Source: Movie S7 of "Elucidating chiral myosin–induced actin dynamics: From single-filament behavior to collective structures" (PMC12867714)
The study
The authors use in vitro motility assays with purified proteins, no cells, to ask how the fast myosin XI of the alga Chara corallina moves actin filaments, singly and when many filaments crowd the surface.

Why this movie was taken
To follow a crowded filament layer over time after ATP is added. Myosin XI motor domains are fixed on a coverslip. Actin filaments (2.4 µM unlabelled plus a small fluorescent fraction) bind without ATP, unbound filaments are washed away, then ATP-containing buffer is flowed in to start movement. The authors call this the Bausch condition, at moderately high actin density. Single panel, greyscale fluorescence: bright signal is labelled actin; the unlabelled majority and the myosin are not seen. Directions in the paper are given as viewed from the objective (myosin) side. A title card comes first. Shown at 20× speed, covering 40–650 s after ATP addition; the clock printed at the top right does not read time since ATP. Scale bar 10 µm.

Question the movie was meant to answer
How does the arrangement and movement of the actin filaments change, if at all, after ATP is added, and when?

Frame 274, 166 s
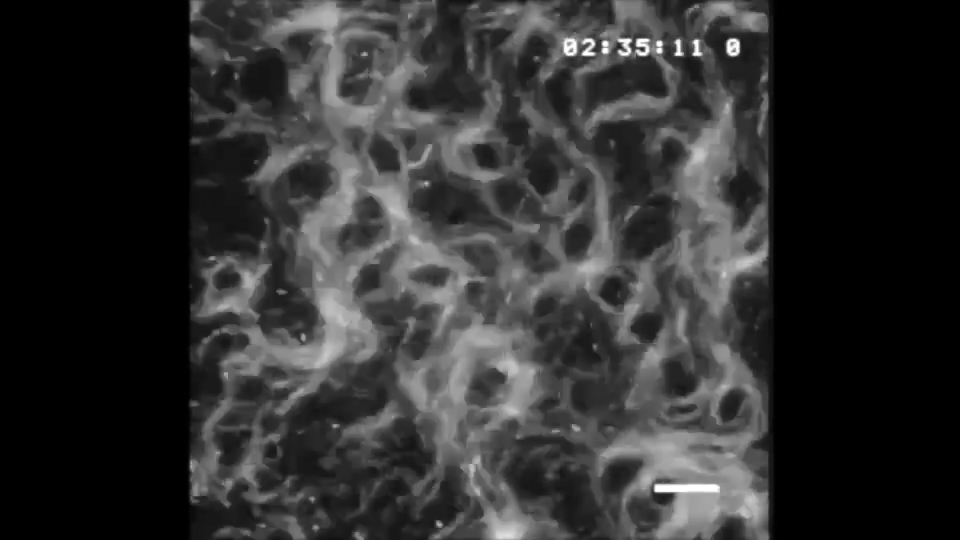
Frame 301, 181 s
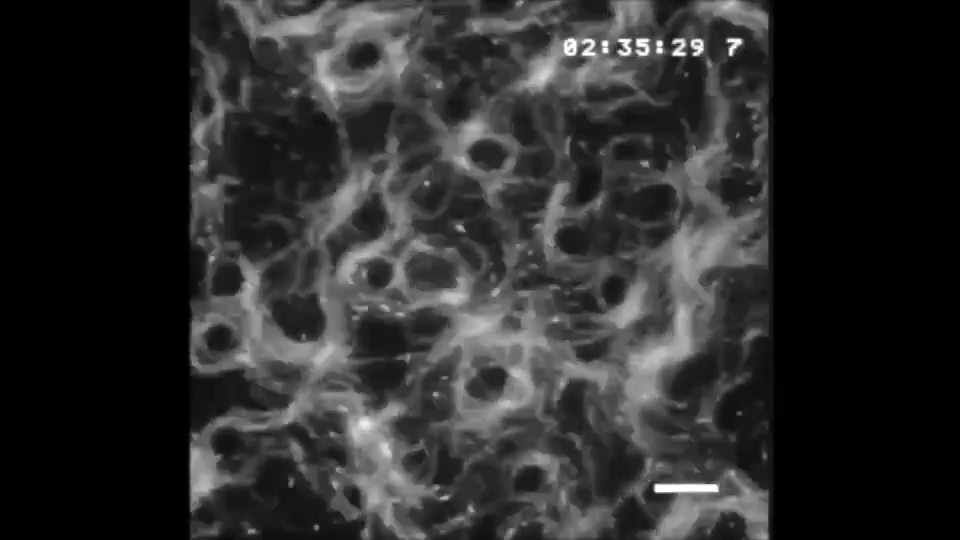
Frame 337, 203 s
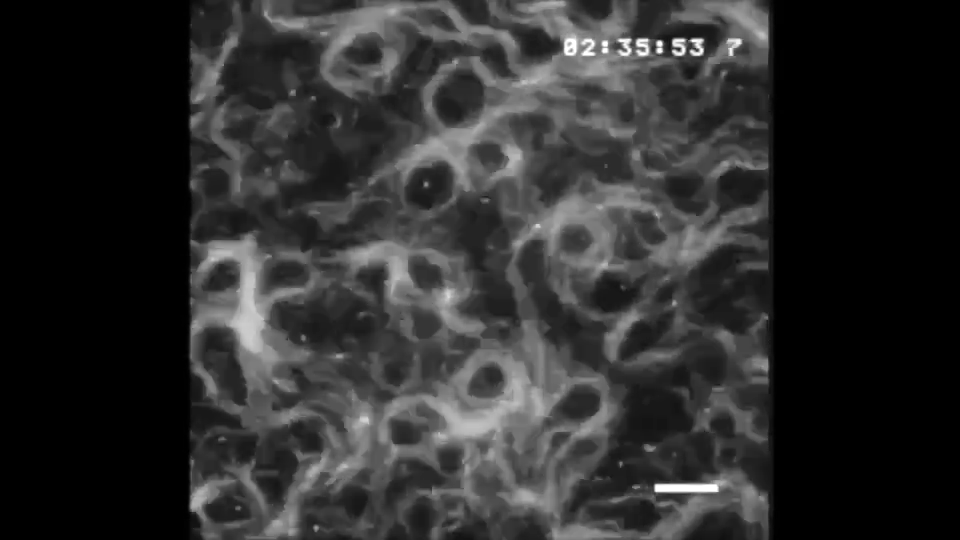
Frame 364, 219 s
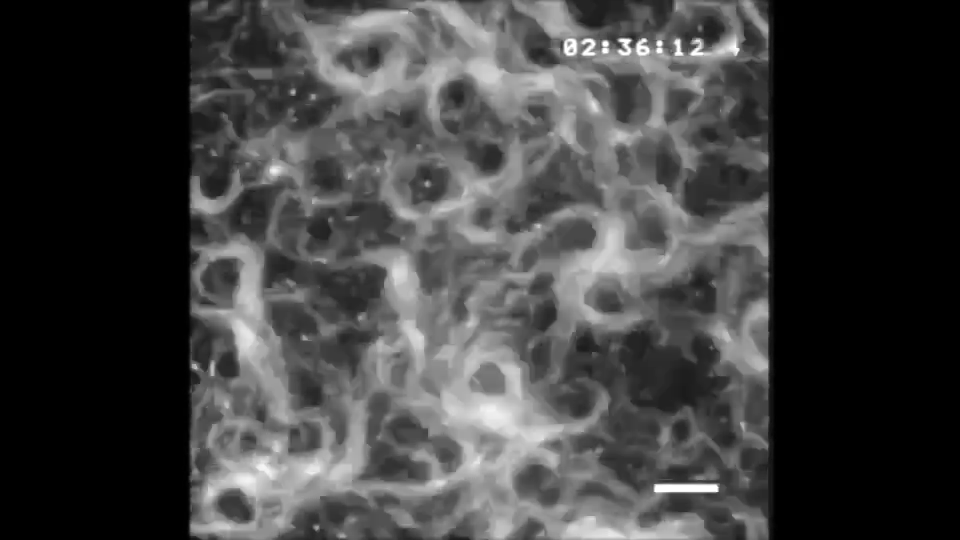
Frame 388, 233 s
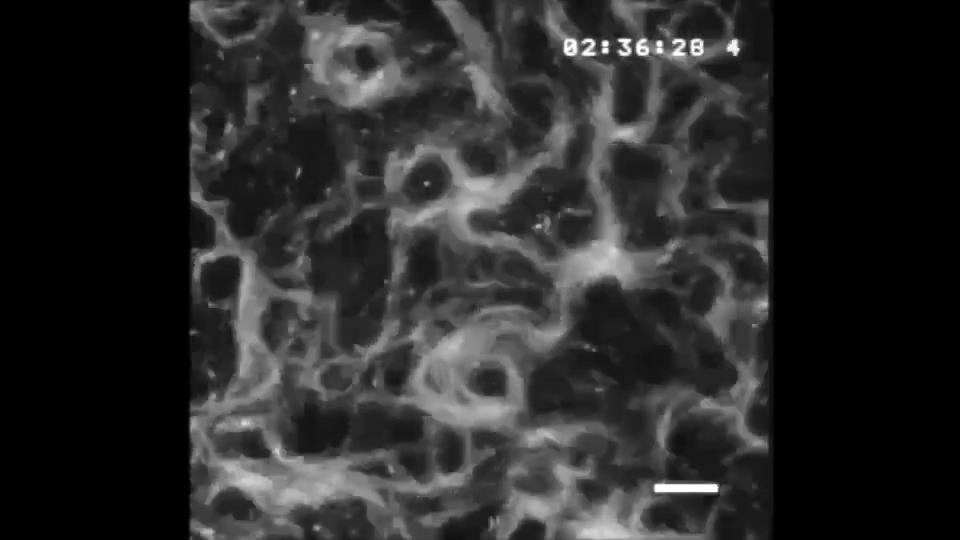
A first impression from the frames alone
No counter-clockwise ring is identified at any stage. Notes report clockwise rotation as displayed wherever direction could be read, in the central, left pair, upper, lower and top rings, and two bright filaments confirm it. Some small early rings were unreadable. One handedness across separate rings points to a built-in bias rather than random choice. Inference: either only clockwise rings form, or counter-clockwise rings form and die young. The unread early rings are where this would show.

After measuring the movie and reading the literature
All readable actin rings turn clockwise
All 17 long-lasting ring tracks in this movie turned clockwise, as did nearly all of the rings measured in five sister movies; many of the briefest early rings could not be read.

The reader saw only clockwise rings and asked whether counter-clockwise ones form and die early. Two tests decide this. One, comparing a motor of opposite handedness, cannot be run from these files. The other, reading direction from first closure, works only in part: 33 of 46 early ring-like tracks are unreadable, and structures lasting about 23 seconds split 5 to 5.

What can be read is one-sided. In the mature central and left rings the texture advances clockwise by about 25-28 degrees per kept frame and twice that over two, so the direction is not a sampling illusion. A bright filament on the right-hand ring passes clockwise from bottom to left. A scan up to frame 977 finds 17 of 17 long-lived tracks clockwise; of 21 medium-lived tracks, 12 are clearly clockwise and none counter-clockwise. The multi-window counter-clockwise scores that I viewed came from gaps in the mesh, not walled rings. Movie S3 shows why: its 20 closed rings are clockwise, while spaces between them score the other way because neighbouring rings brush past. This misled my first hand-placed circles. One strong single counter-clockwise window, at frame 629, I did not view.

Among early tracks 13 read clockwise and none counter-clockwise. Among tracks gone by frame 600, 18 read clockwise and one counter-clockwise, with about two expected by chance. So wrong-handed rings being purged is not seen, but some tracks may be fragments of rings that survived, and a minority of brief counter-clockwise rings is not excluded.

Across five other movies 52 of 53 rings are clockwise, in S2, S3, S4, S11 and villin S14; the last, in S11, is unclear. Lanes of opposite slope appear inside S3 rings, matching the paper's 11% counter-clockwise filaments: one handedness per ring is not one direction per filament.

The likely cause is the motor's sideways steering. The paper's single-filament histogram lies wholly on the clockwise side, and ring inner curvature is close to filament curvature. That link is inferred, not tested here. Absolute handedness rests on the authors' stated viewing side.

The paper already reports and explains clockwise rotation. What I add is a ring count and a partial reading of short-lived rings. FtsZ filaments with clockwise-biased paths also make chiral rings. The finding is sound and largely known.

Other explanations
1) CCW rings also form but die young (about 5%). Needed test: direction from first closure. Only partly possible: readable short-lived tracks are 18 CW to 1 CCW, with about 2 expected by chance, but 41 of 60 are unread and 2-window tracks are 5 to 5. With 0 CCW of 13 readable early tracks, a CCW share up to about 20% is not excluded (my arithmetic).

2) Aliasing (under 1%). Against: shift proportional to lag; S2, sampled about 8 times finer, gives the same sign.

3) Mirrored image. Cannot be tested in pixels; it would flip all rings alike and leave uniformity unchanged. The paper states an objective-side view.

4) Shared flow or drift (under 1%). Against: separate fixed rings, different salt, density and villin all give CW.

5) Random choice of handedness (rejected for lasting rings: 17 of 17).

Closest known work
Nearest: PMC12867714, the source (opened). Same rings, same CW direction, same proposed cause. Left as new: a ring-by-ring count and direction of readable nascent and short-lived tracks.
PMC10709145 (passages read): FtsZ filaments with CW-biased paths form chiral rotating rings at intermediate density. Same principle; treadmilling instead of motors.
PMC10374968 (passages read): Drosophila myosin 1D turns actin in one direction, described as counterclockwise/leftward; 1C has no preference. Single filaments, no rings.
PMC10646037 (abstract only): membrane-bound myosin IC rotates filaments about their long axis; no rings.
The authors' preprint on myosin ID rings is cited in the source, not opened.

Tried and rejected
- Hand-placed S3 circles first gave two apparent CCW rings and one null. Overlay showed they sat off the rings; the 20 closed rings are CW and all six CCW-scoring circles are gaps between CW rings.
- CCW-scoring multi-window tracks in the main movie are mesh gaps on viewing; the strongest single CCW window (frame 629) was not viewed.
- Halving the time step with even frames: not kept.
- S11 at short lags is dominated by zero shift; longer lags were needed.
- Frames 977-1096 were not scanned by the detector; only two rings were measured there.

